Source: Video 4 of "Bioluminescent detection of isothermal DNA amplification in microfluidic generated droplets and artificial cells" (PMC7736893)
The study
The authors make small water-in-oil droplets holding a cell-free reaction that copies a chosen DNA sequence at constant temperature (LAMP) and reports on it with light (BART: pyrophosphate released by DNA synthesis is converted to ATP, which luciferase uses to emit light). They image the light from droplets and artificial cells.

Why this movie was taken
Two reaction mixes, with and without artificial 35S promoter DNA, were blended at a changing ratio before droplet formation, giving a row of droplets from about 8.7 × 10^9 to 0 DNA copies each. The droplets, in mineral oil, are parked in one length of tubing in a water bath device held at 60 °C. The greyscale picture is a still taken beforehand; the overlaid colours show photon counts (apparently blue low, red high; no colour scale is printed). Which tubing end holds most DNA is not stated. One frame per 10 s, 180 frames, 30 min. No scale bar.

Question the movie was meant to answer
How does light output over time compare between droplets along the tubing that hold different amounts of DNA?

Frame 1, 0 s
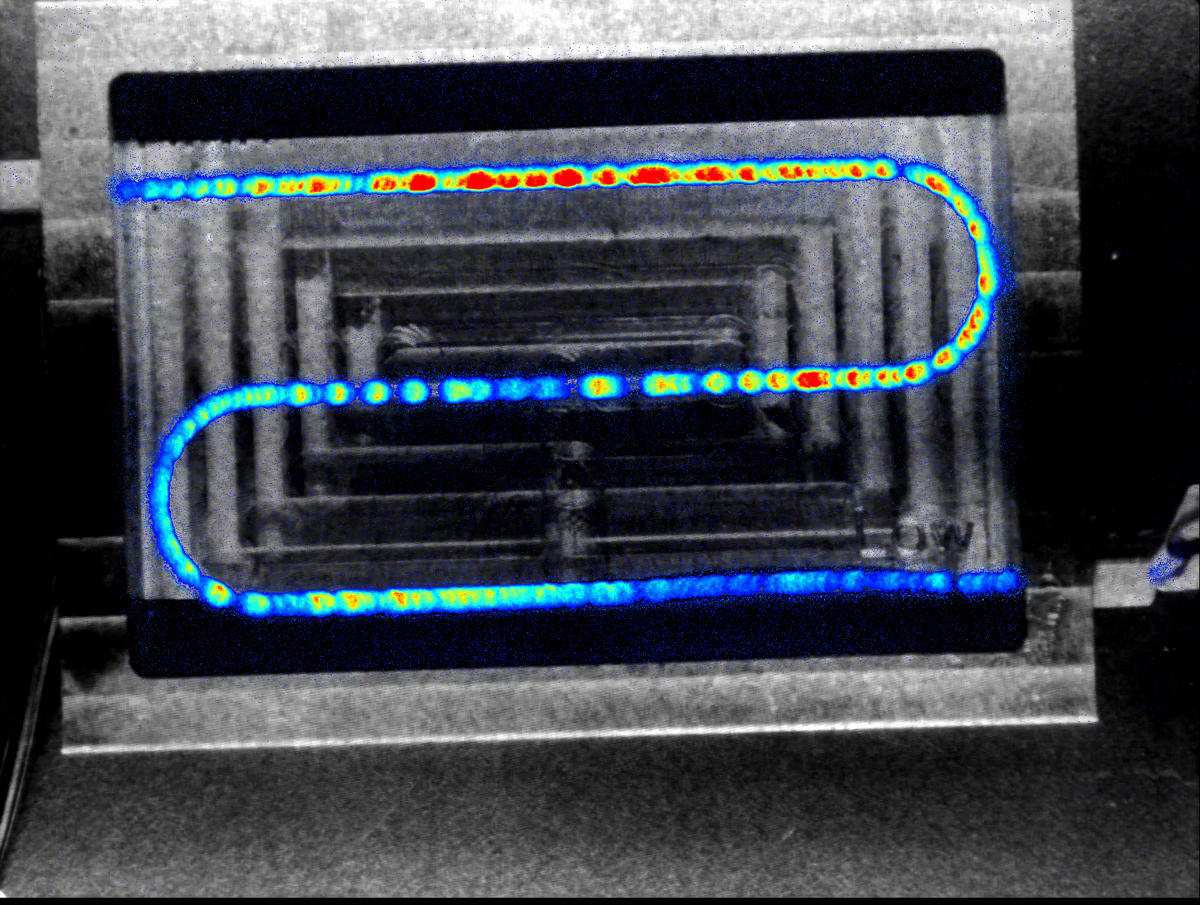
Each aqueous droplet is a separate reactor, isolated from its neighbours by mineral oil. In LAMP, a strand-displacing polymerase extends looped DNA at constant temperature and releases one pyrophosphate per nucleotide added. In standard BART chemistry, ATP sulfurylase combines that pyrophosphate with adenosine phosphosulphate (APS) to make ATP, which luciferase uses with luciferin to emit light. Light therefore reports the ATP built up from released pyrophosphate, on top of a background from dATP, which luciferase also accepts. In other BART work it rises to a peak and then falls abruptly, with more template peaking earlier (PMC2994769). The row of droplets tests whether template number sets that timing here.

At the first frame the luciferase is already active throughout the row. Output is strongest midway along one outer straight run, stays fairly high around the adjoining bend, and is weak at both tubing ends, weakest over a long stretch at the far end. Because the template-free droplets should lie at one end, this widespread glow probably includes background luciferase activity on dATP, with perhaps some contaminating ATP. The mid-run maximum does not fit a simple rise with copy number. Some droplets may already be amplifying, but uneven heating or droplet volume could also contribute, since larger droplets emit more photons. One frame cannot separate these or show which end is DNA-rich.

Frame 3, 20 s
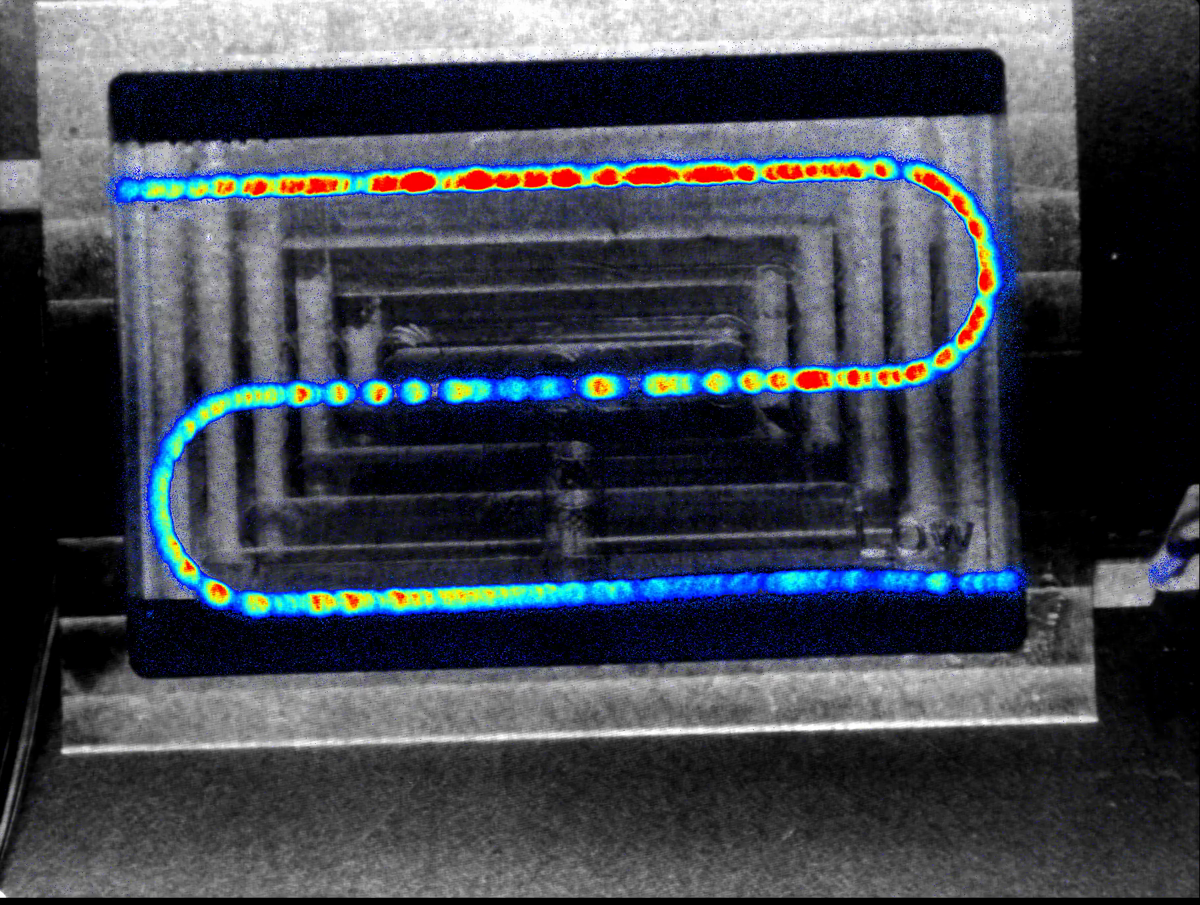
Luciferase is turning out photons faster than at the start, and the gain is shared along almost the whole row. The largest relative rises are in the second bend, where output grows by roughly half, and in the first bend and the droplets near the tubing end of the outer run. The middle run and the far run gain roughly a tenth to a third, and droplets midway along the outer run reach the top of the count range. The droplets stay put and their ranking barely changes, so no separate group is yet firing on its own.

A pool of contaminating ATP simply being used up should make the glow fade, so the rise counts against that as the whole explanation. Probably the droplets are still warming towards 60 °C, which would speed ATP sulfurylase and luciferase together, or pyrophosphate-derived ATP is building up. Early amplification could add to this in DNA-rich droplets, but so short and widely shared a rise does not isolate a template effect. The brightest droplets are clipped by the display, so their relative gains cannot be compared.

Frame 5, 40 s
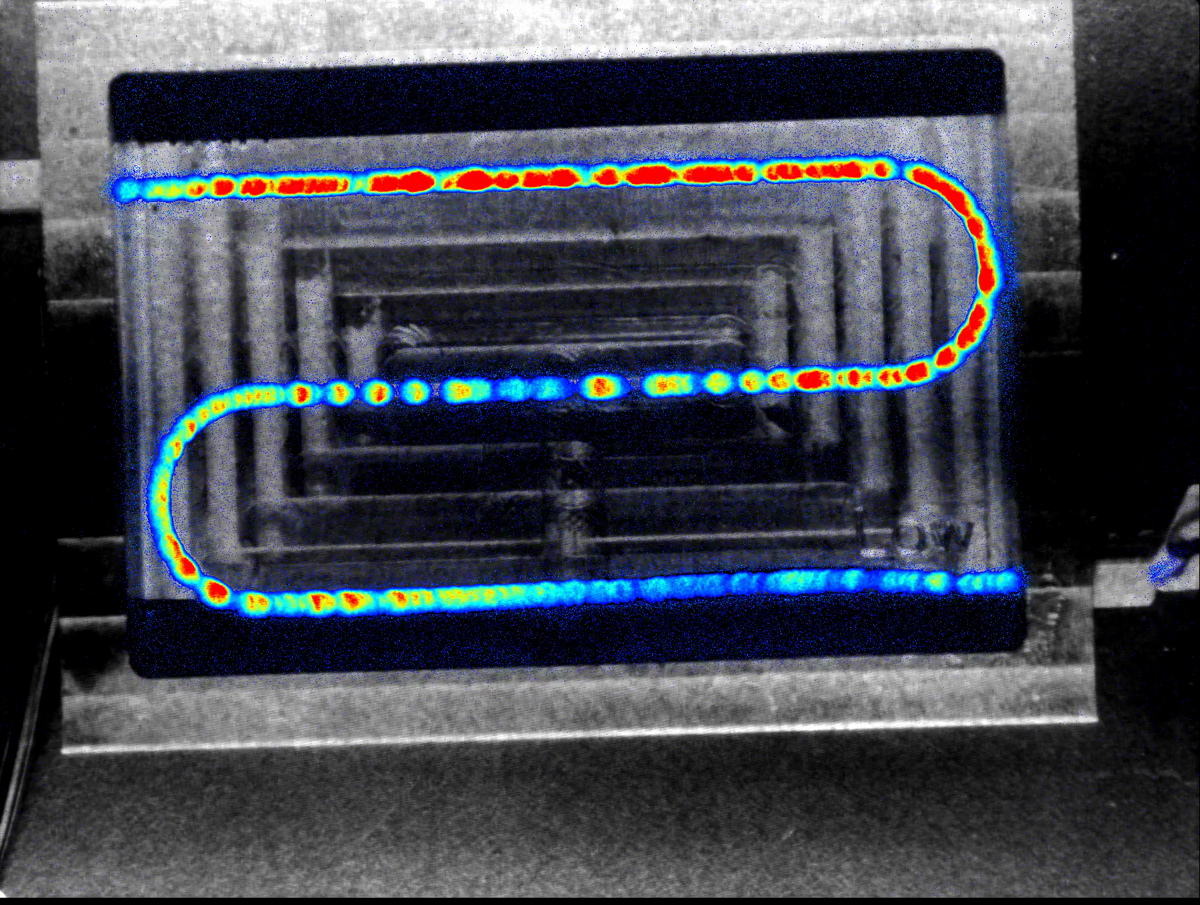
Luciferase output is still creeping up, most clearly in the second bend, which gains by roughly a quarter to a third, while separate strong patches in the first bend fill in to the top of the count range. Droplets near both tubing ends also brighten. The middle run hardly changes, the strong middle of the outer run has levelled off, and the central stretch of the far run slips slightly. The gains are therefore largest in the bends and at the ends, close to the device edges. Tubing there probably warms later, so a background process shared by all droplets remains the simplest explanation, although template-driven synthesis cannot be excluded.

In the middle run, strong and weak droplets sit almost side by side and largely keep their ranking. Neighbours should hold similar DNA numbers, since the blend was changed gradually, so this patchiness probably reflects droplet volume and oil spacing more than template. No droplet has yet shown the rise and fall expected of a BART peak.

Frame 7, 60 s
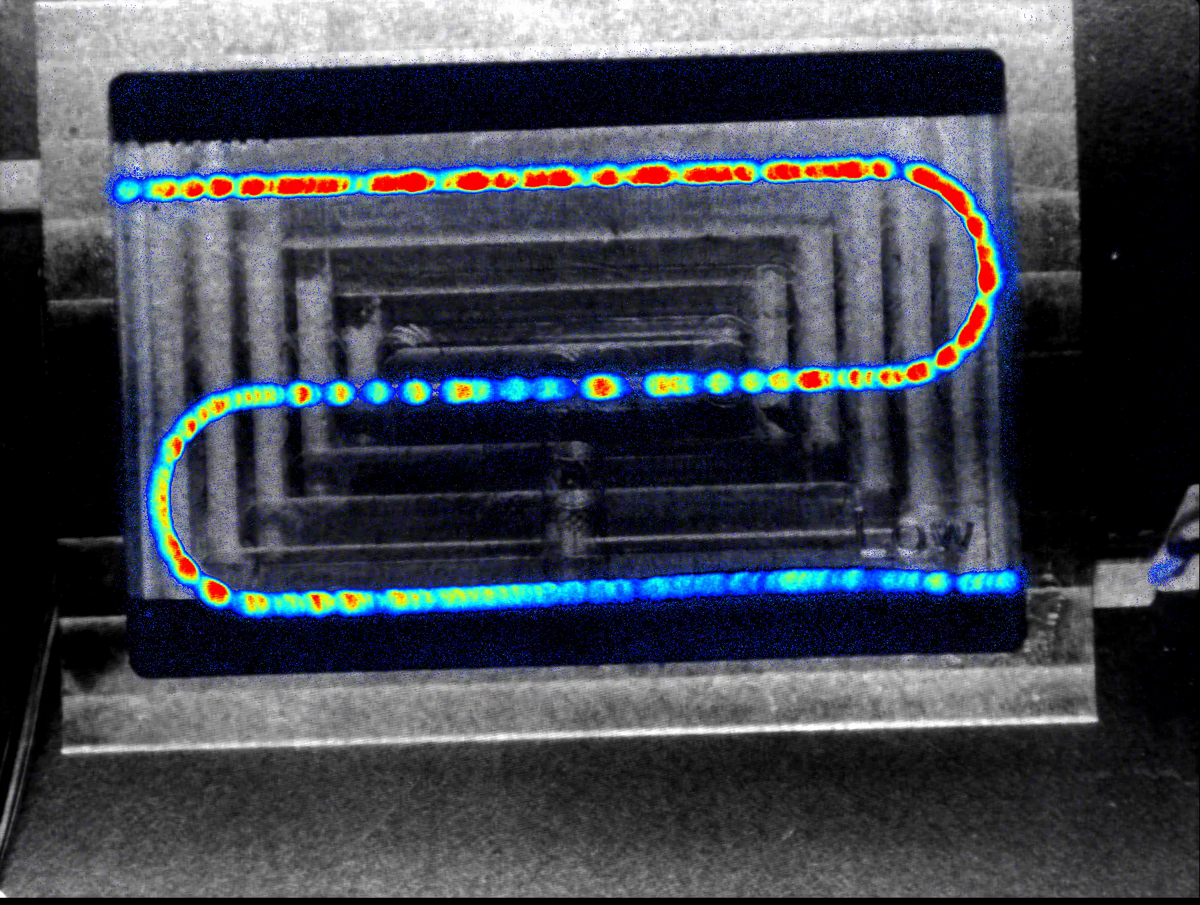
The shared rise in luciferase output is breaking up, and different parts of the row now change separately. Droplets just inside the tubing end on the outer run still brighten, as do several in the upper part of the second bend and, by about a tenth, the weak stretch towards the far end. Meanwhile the middle of the outer run, the stretch just past the first bend and the first stretch of the far run dim by about a tenth. If warming drove the earlier climb, central stretches have probably passed their background maximum while edge stretches are still approaching it; clipping could hide changes in the strongest droplets.

In the middle run, one droplet loses its strong core and about half its output over the 20 s while the next droplet toward the centre brightens slightly. Neighbours should hold similar DNA, so opposite trends argue against copy number as the cause. The fall could be an early BART peak in one reactor, but slight droplet deformation or movement, or exchange of contents if the oil gap is incomplete, is also possible. No wave of peaks travels along the row, so the template gradient is not yet readable.

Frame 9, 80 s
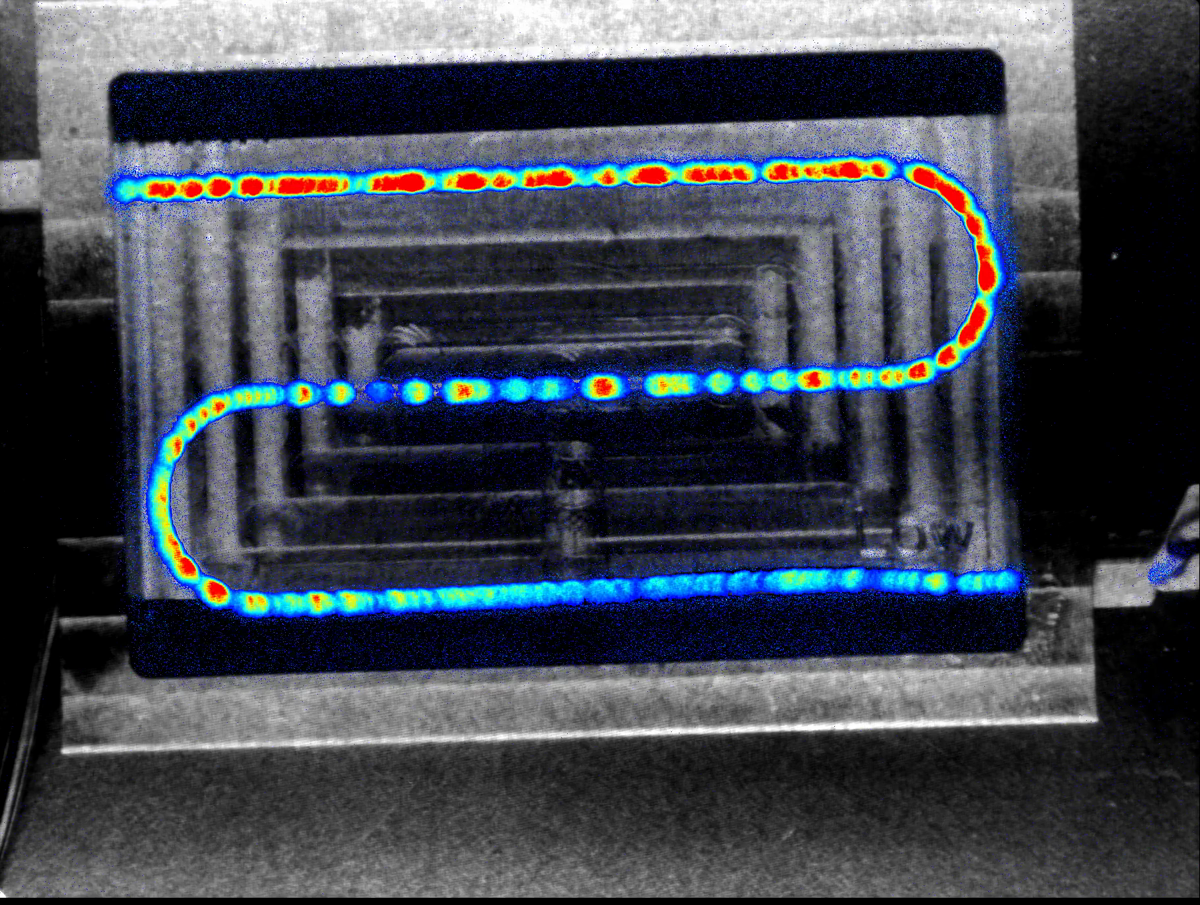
Luciferase output has stopped rising together and is starting to fall in much of the row. The middle of the outer run, both ends of the middle run and the first half of the far run all dim, most strongly the stretch just after the second bend. Droplets near the tubing end on the outer run still brighten, and so, faintly, does the far half of the last run. In other BART work the starting glow comes mainly from dATP and decays as products inhibit luciferase and heat inactivates it (PMC2994769), so this decline probably marks the same decay. The late gains lie near both tubing ends, so later warming there is more likely than DNA synthesis.

In the middle run, one droplet near the second bend fades steadily to almost nothing while its neighbours stay bright. The droplet beside it does not gain, so exchange of contents is unlikely. A lone early BART peak is possible, but local ATP or enzyme loss fits an isolated fall better.

The word "Low" written on the device beside the weak end may mark low DNA, though its meaning is not stated.

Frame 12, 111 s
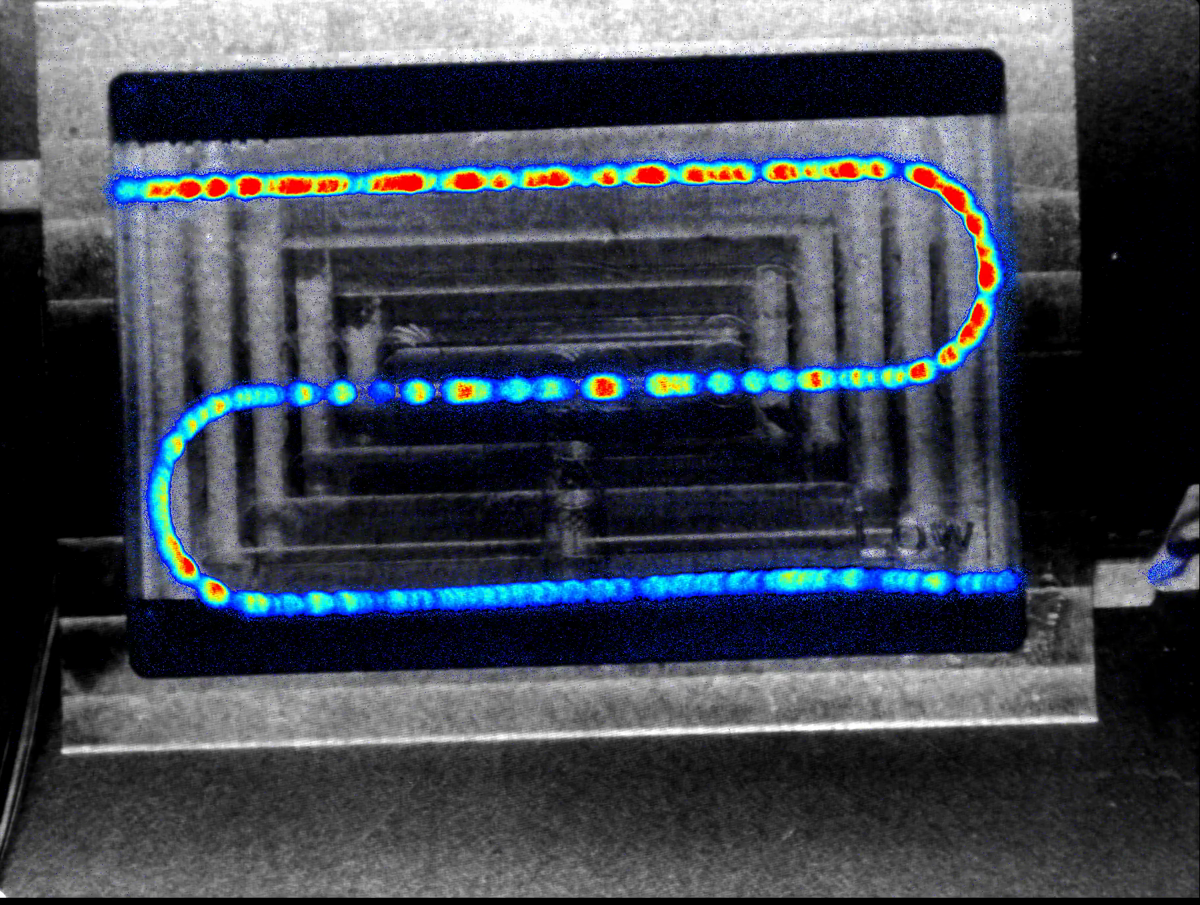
Luciferase output is now falling along most of the row, as its activity drops in many droplets together. The second bend and the stretch beyond it fade most clearly: droplets in the upper bend lose their strong spots and about a third of their output, those at its lower exit shrink back, and the stretch beyond sinks towards the even, weak glow of the far run. On the outer run and first bend, strong patches narrow and break up, and the brightening near the tubing end has stopped. One weak stretch of the far run, short of "Low", still edges up.

The decline is gradual and broadly shared, with no peak travelling from droplet to droplet, so it probably marks the decay of the background glow: luciferase working on dATP is slowly inhibited by its products or lost to heat, as in template-free BART reactions elsewhere (PMC2994769). A DNA-driven BART peak should be staggered by template number. Clipping may hide part of the loss in the strongest droplets, so their apparent persistence does not prove ongoing synthesis.

The lone faint droplet in the middle run stays dim, with no recovery, while the brightest central droplet barely changes.

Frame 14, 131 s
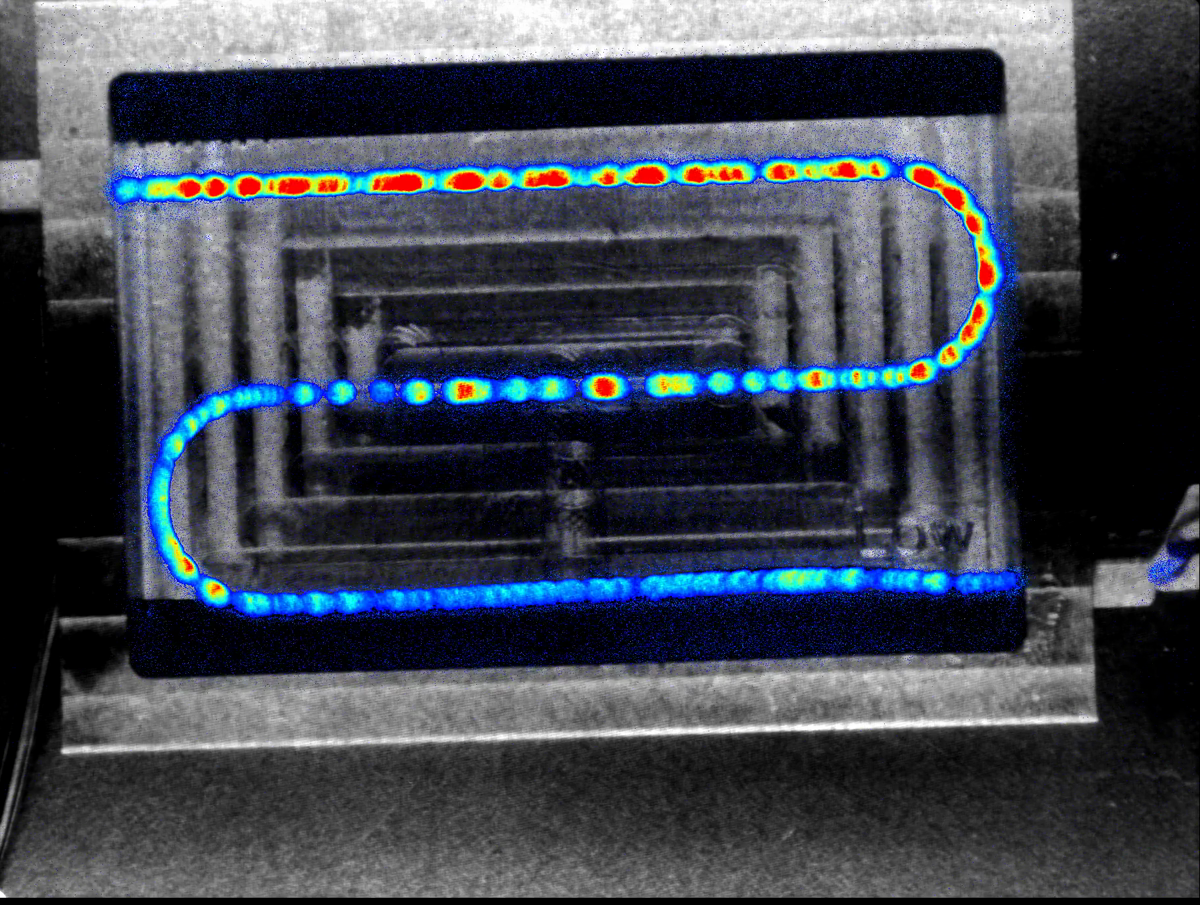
The two halves of the row are starting to diverge. Luciferase output keeps slipping in the second bend and most of the far run: the upper bend weakens, the strong spots at its lower exit shrink further, and the stretch beyond settles to an even, low glow. Midway along the outer run the fall has stopped and several strong patches have filled in slightly, although droplets nearest the tubing end and in the first bend still weaken. The centre of the middle run barely changes, while its part near the second bend dims and its faint droplet stays dim.

The fading droplets are probably still losing background luciferase activity. Midway along the outer run, new ATP may be starting to offset that decay, as ongoing DNA synthesis there would predict, but locally warmer tubing would also fit, and clipping hides modest changes. The drop of the whole row in one intervening frame, with full recovery in the next, is too brief and uniform to be chemistry. No staggered BART peaks have appeared.

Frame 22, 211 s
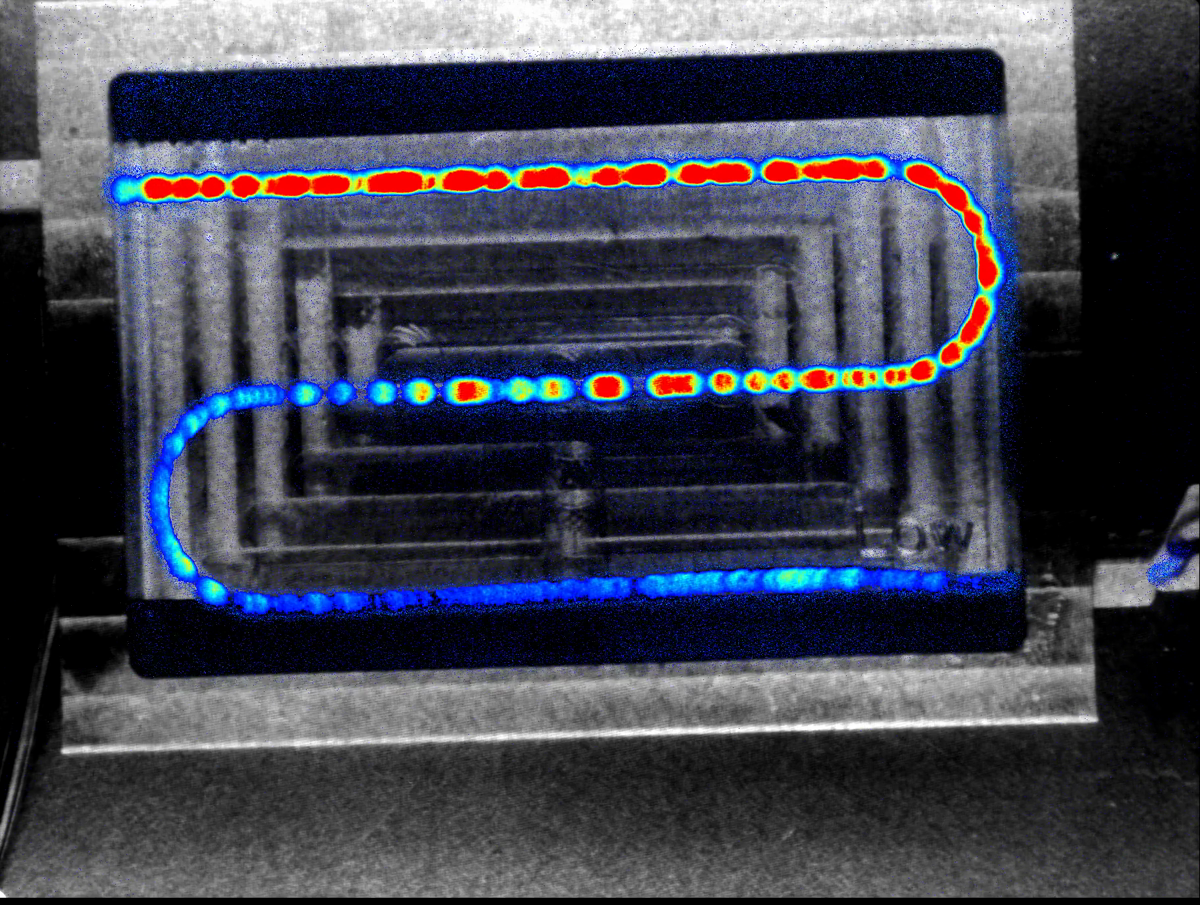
DNA amplification has probably become the main source of ATP in part of the row. Luciferase output climbs first midway along the outer run, already rising by about 150 s, and then in droplets nearer the tubing end, around the first bend and along the adjoining half of the middle run. Meanwhile the second bend and far run keep fading, so no new ATP supply is yet visible there, although the last droplets before the second bend begin to turn up near the end of the interval.

This staggered onset, with the outer half of the row ahead, is what a template gradient predicts if the outer end is DNA-rich, and it fits "Low" marking the DNA-poor end. A simple shared warming or brightness change would not raise one half while lowering the other. The onset begins mid-run rather than at the tubing end, however, so uneven heating probably contributes. Clipping hides which droplets are strongest, and none has yet clearly peaked.

The faint middle-run droplet is recovering while its neighbour toward the second bend dims, so my earlier suggestions of permanent enzyme loss or a completed BART peak there now look unlikely.

